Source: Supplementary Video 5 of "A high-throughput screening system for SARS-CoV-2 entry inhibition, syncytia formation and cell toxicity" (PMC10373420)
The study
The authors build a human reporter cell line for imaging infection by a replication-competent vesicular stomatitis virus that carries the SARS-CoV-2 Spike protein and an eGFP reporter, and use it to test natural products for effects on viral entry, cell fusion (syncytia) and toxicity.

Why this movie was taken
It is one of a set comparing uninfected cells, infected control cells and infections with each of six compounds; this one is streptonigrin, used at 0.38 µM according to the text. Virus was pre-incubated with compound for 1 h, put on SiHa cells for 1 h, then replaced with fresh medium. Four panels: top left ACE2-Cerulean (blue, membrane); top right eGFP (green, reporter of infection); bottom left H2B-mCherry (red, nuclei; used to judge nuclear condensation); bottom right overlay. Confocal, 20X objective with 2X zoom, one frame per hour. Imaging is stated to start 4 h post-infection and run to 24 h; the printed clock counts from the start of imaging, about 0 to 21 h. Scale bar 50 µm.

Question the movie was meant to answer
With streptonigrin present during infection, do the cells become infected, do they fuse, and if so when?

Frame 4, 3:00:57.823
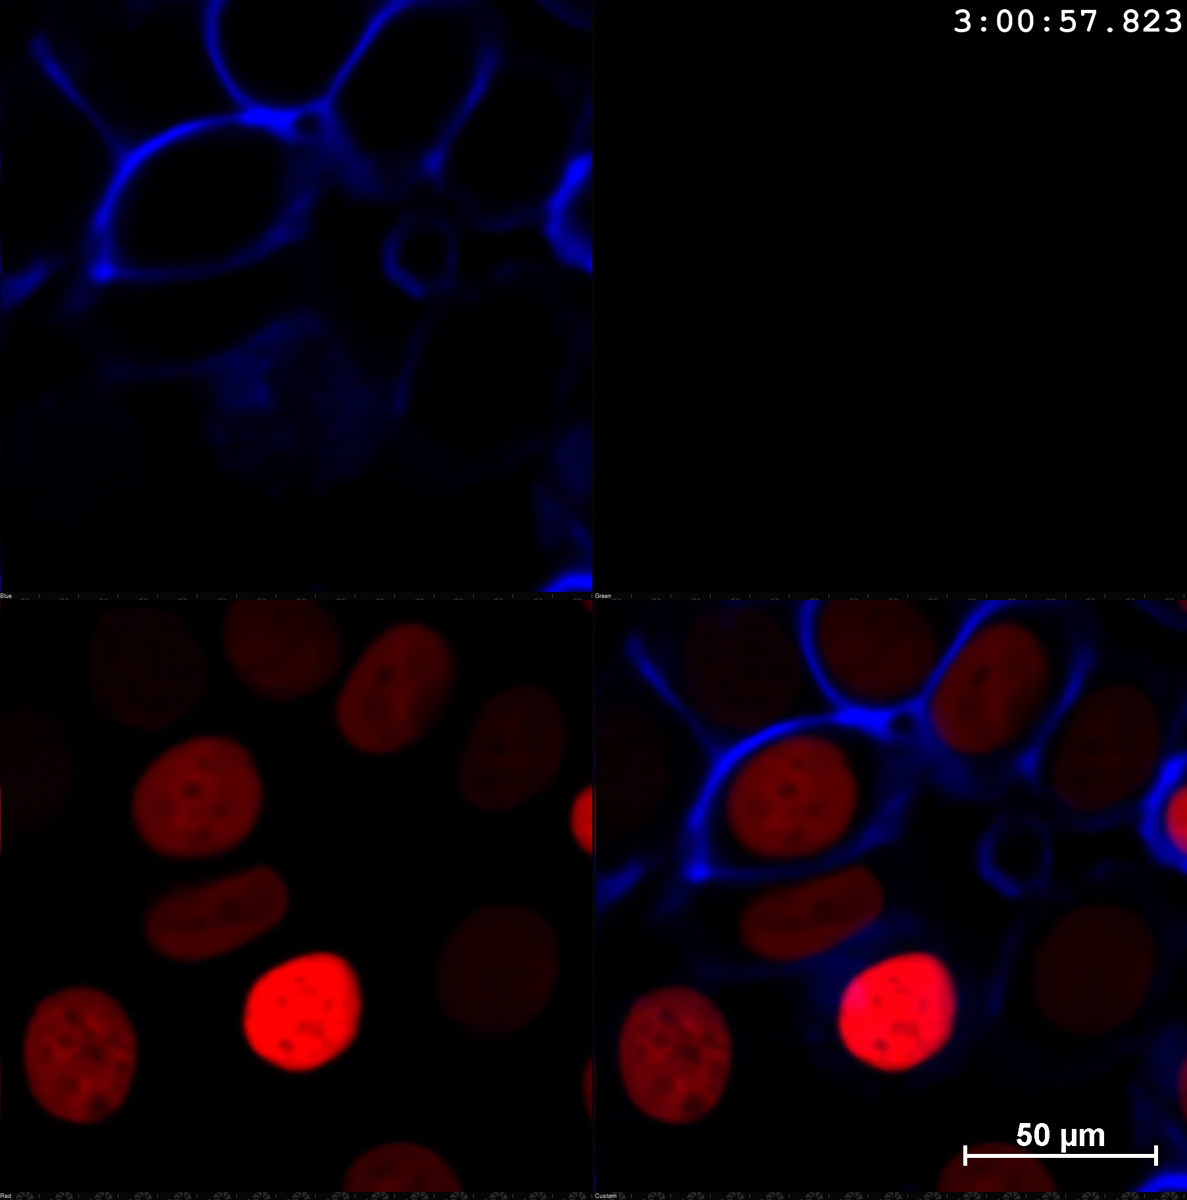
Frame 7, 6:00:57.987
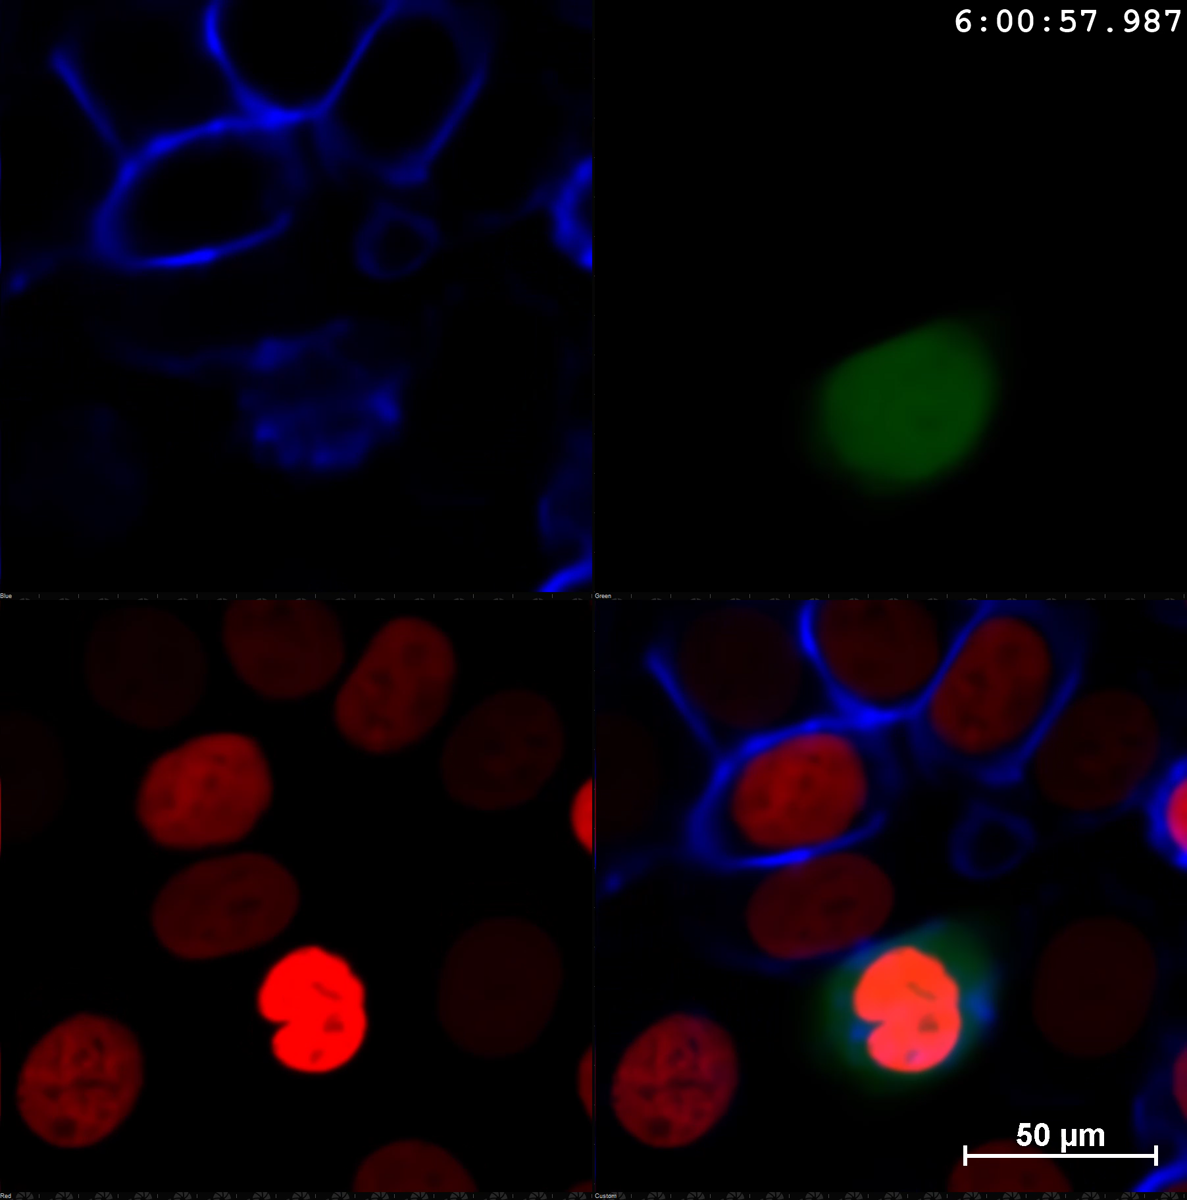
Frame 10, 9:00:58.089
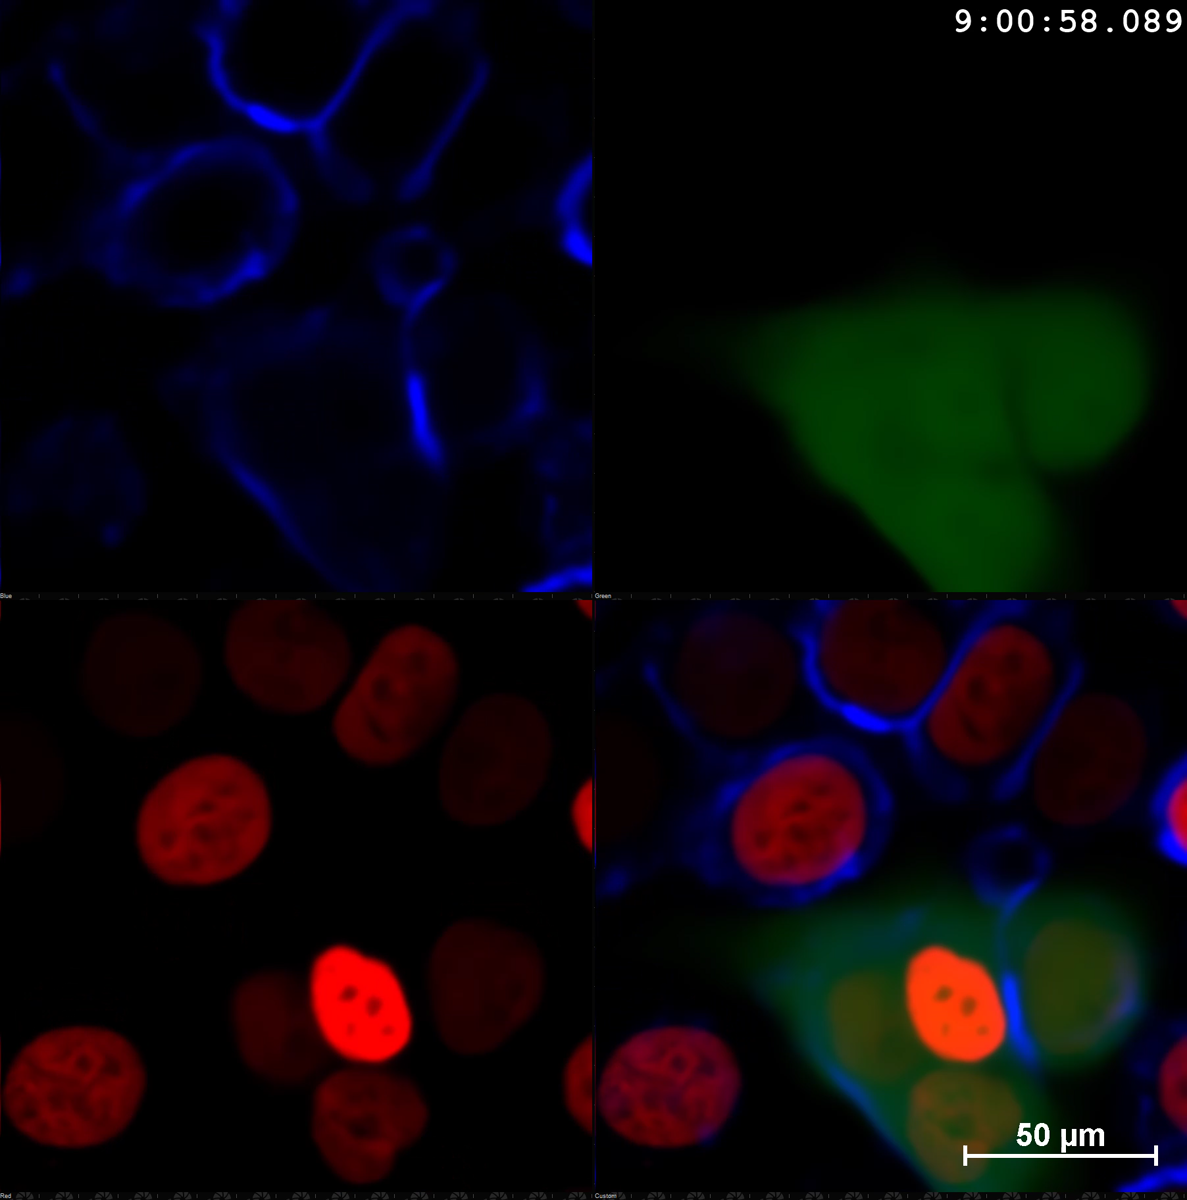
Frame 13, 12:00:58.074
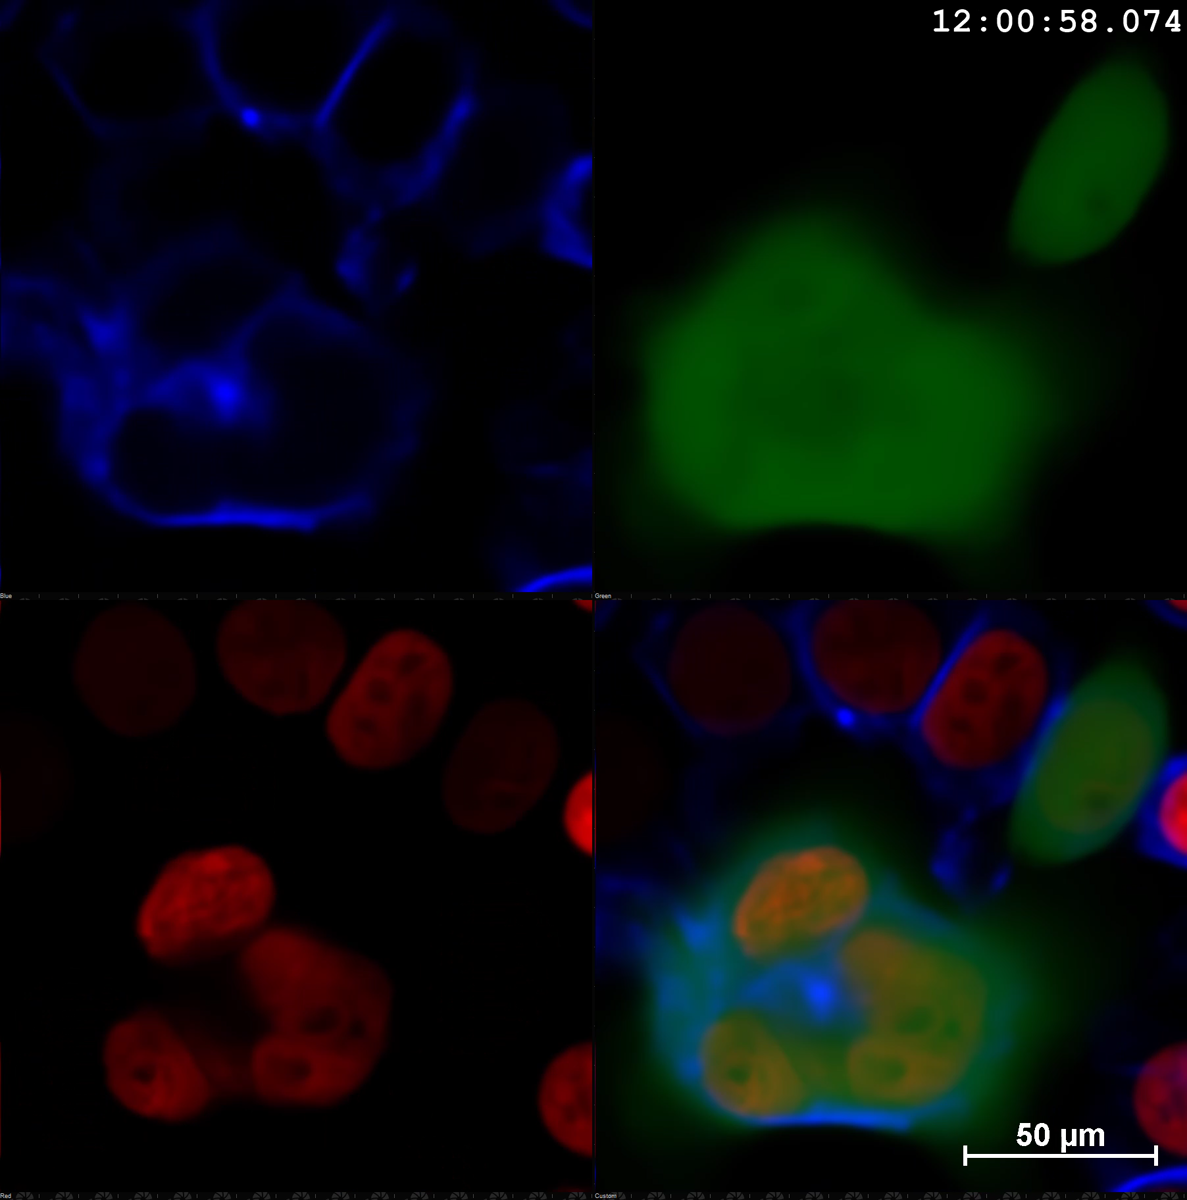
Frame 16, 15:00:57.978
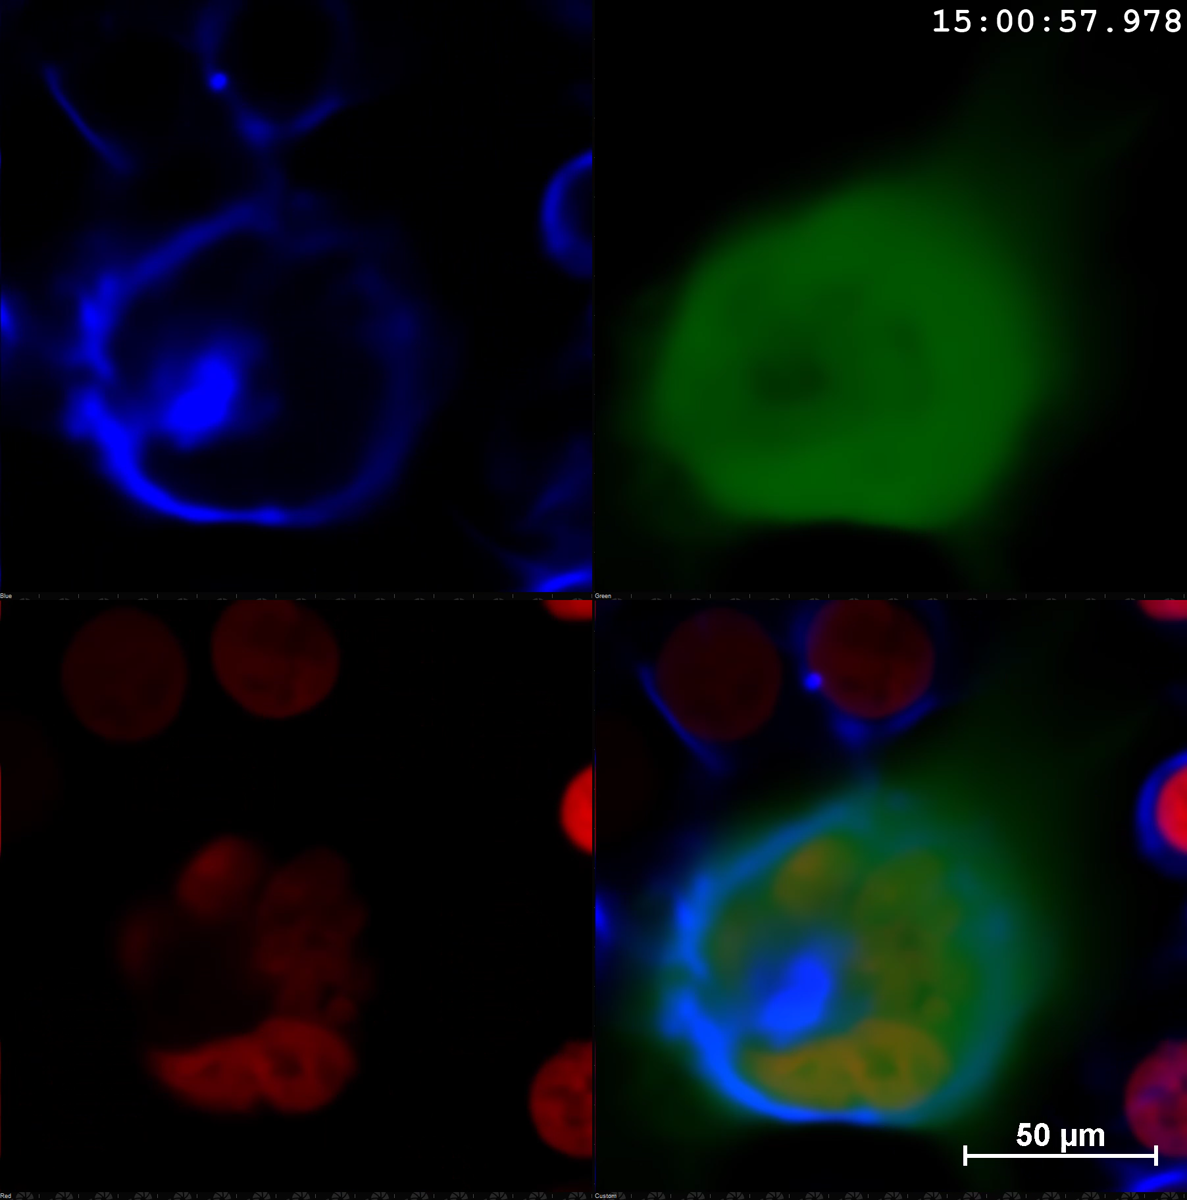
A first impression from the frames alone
ACE2 partition peaks after eGFP already matches on both sides, vanishes, and an internal ACE2 cluster appears in the same hour. Seen: the ACE2 border with the right-hand cell is faint at 8 h and a bright line at 9 h, when eGFP is similar on both sides. At 10 h the line is gone and an ACE2 cluster first appears among the nuclei. Established: Spike-ACE2 contacts can concentrate receptor, and cytosol can pass through small pores. Inference: receptor may keep accumulating at a contact after pores open. The dissolving partition may then be internalised and seed the cluster, making the cluster partly a record of consumed cell borders rather than ordinary Golgi. The notes describe the partition and the cluster but do not link them.

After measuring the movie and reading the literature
Receptor-rich border seen once after cytoplasm mixing
In one of seven cells drawn into a virus-made giant cell, a border rich in the receptor ACE2 was still standing when the green marker was already equal on both sides, but nothing in the movie shows that this border feeds the ACE2 cluster that grows among the nuclei.

The test that would settle the reader's idea, following ACE2 from border to cluster, cannot be done with one plane per hour and no organelle marker. The fused cells also moved in depth at the critical step: the bright donor nucleus leaves the plane while neighbours stay steady.

What is seen is narrower than the finding. An infected cell displaying Spike recruits seven neighbours in this movie. In one of them, the right-hand cell at 9 h, a near-saturated ACE2 bar stands on a groove in eGFP while eGFP is similar on both sides (58 and 60, groove 45, ACE2 248). The other six show no such bar on the axis between nuclei; three are simply still apart in the plane at 11 h. The right cell went from no eGFP to donor level in one hour, whereas the donor needed about four, so transfer through fusion is the likely source (inference). An hour later the bar is gone and an ACE2 patch lies where the donor nucleus had been.

The stated order is not shown. Build-up and filling fall between the same two frames, and the faint 8 h arc is not clearly the same contact. In the geldanamycin movie one contact is already near-saturated for five frames before its partner turns green, then stands for four more as the partner brightens. This suggests build-up first, but that partner fills over two hours and may be newly infected. Neighbouring cells in the control and Scillaren movies are green without having merged, so matched green alone is weak evidence.

The link to the cluster is not supported. The bar holds 354,000 display units and the first patch 125,000, which would fit. But the cluster grows 4.2-fold in the next hour with no merger in view, only 1.36-fold when two cells do merge, and ends at least 6.5 times the bar. Under geldanamycin, losing one partition was followed by less bright interior ACE2, and the later rise began while the other partition stood. Unfused control cells already carry an ACE2 spot beside the nucleus, so gathering of Golgi or recycling compartments is more likely. Against that, the control syncytium's cluster stays dim, so the strong growth here remains unexplained. The bar may instead have spread, or joined the small ring it touches.

The source paper scores only onset time (Supplementary Fig. 7 is a workflow). The nearest paper, PMC10507024, already describes ACE2 super-clusters and cytosol transfer before a visible pore; PMC8104966 describes synapses and their retraction. What remains is one clear example of that known stage during infection.

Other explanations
1. Partition internalised and seeds the cluster (first reader), about 10%. For: same hour, 1 event; first patch (125,000) fits within the bar (354,000); patch about 54 px away. Against: cluster ends at least 6.5 times the bar; largest fold growth occurs with no merger in view; two mergers bring only 1.36-fold. In the geldanamycin movie, loss of the lower partition (frames 13-14) is followed by a fall in interior bright ACE2 (fraction over 100: 0.134 to 0.007), and interior ACE2 then rises (0.134-0.193, frames 16-17) while the upper partition still stands. A minor early share is not excluded.

2. Bar spreads over the surface or retracts into the small ring it touches, about 45% as its main fate. For: physical continuity, ring gains about 81,000. Against: only about a quarter of the bar; ring may move in z.

3. z-motion alone makes bar vanish and patch appear, about 20%. For: donor nucleus leaves the plane in that hour. Against: eGFP groove and the right cell's separate outline are also gone at frame 11.

4. eGFP bleed into Cerulean: rejected as main source.

5. Right cell separately infected, about 5%: filling from 0 to donor level within 1 h is far faster than the donor's own rise.

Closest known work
Nearest: PMC10507024 (opened). Same: ACE2-GFP concentrates at Spike contacts within minutes into immobile 10-20 µm super-clusters; a cytosolic marker enters ACE2 cells before a visible pore ("semi-fusion"). Differs: transfected Spike, minutes scale, semi-fused cells almost gone after further incubation in controls. The passages read do not trace ACE2 into a central cluster.

PMC8104966 (opened). Same: ACE2-Spike synapses precede all observed fusions; in most examples a Spike cluster retracts into the ACE2 cell before pore dilation, possibly by endocytosis, which is close to the reader's internalisation idea; nuclei clump centrally. Differs: no border-to-juxtanuclear-cluster link; endocytic markers did not co-localise and no single route was essential.

PMC10373420 (opened): the source; not discussed there.

PMC4464655, PMC2646142, PMC7244324, PMC11784143 (openings only): background, no match.

Left as new: at most, one or two examples of a standing ACE2 partition with matched eGFP during replicating-virus infection.

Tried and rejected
- My own first reading that other recruits in this movie "show the same thing" at 11 h: withdrawn after nucleus-to-nucleus profiles; those cells are separated by eGFP gaps.
- Conservation of bar against cluster: first patch fits, later cluster does not.
- Uninfected baseline: contacts saturate in display, so no valid contact-to-rim ratio.
- Field-wide refocus rejected; local z-motion kept.
- eGFP bleed too small.
- Thresholding merged cluster and rim, replaced by hand-placed circles; growth values approximate.
- A hand-placed "donor" point in the geldanamycin movie read 0 eGFP before frame 14, so it missed the donor and is not used.
- Distances left in pixels: scale bars disagree, 50 µm in movies and 10 µm in Fig. 3.
- Videos 1, 7, 9 and 10 not opened (five-movie limit).

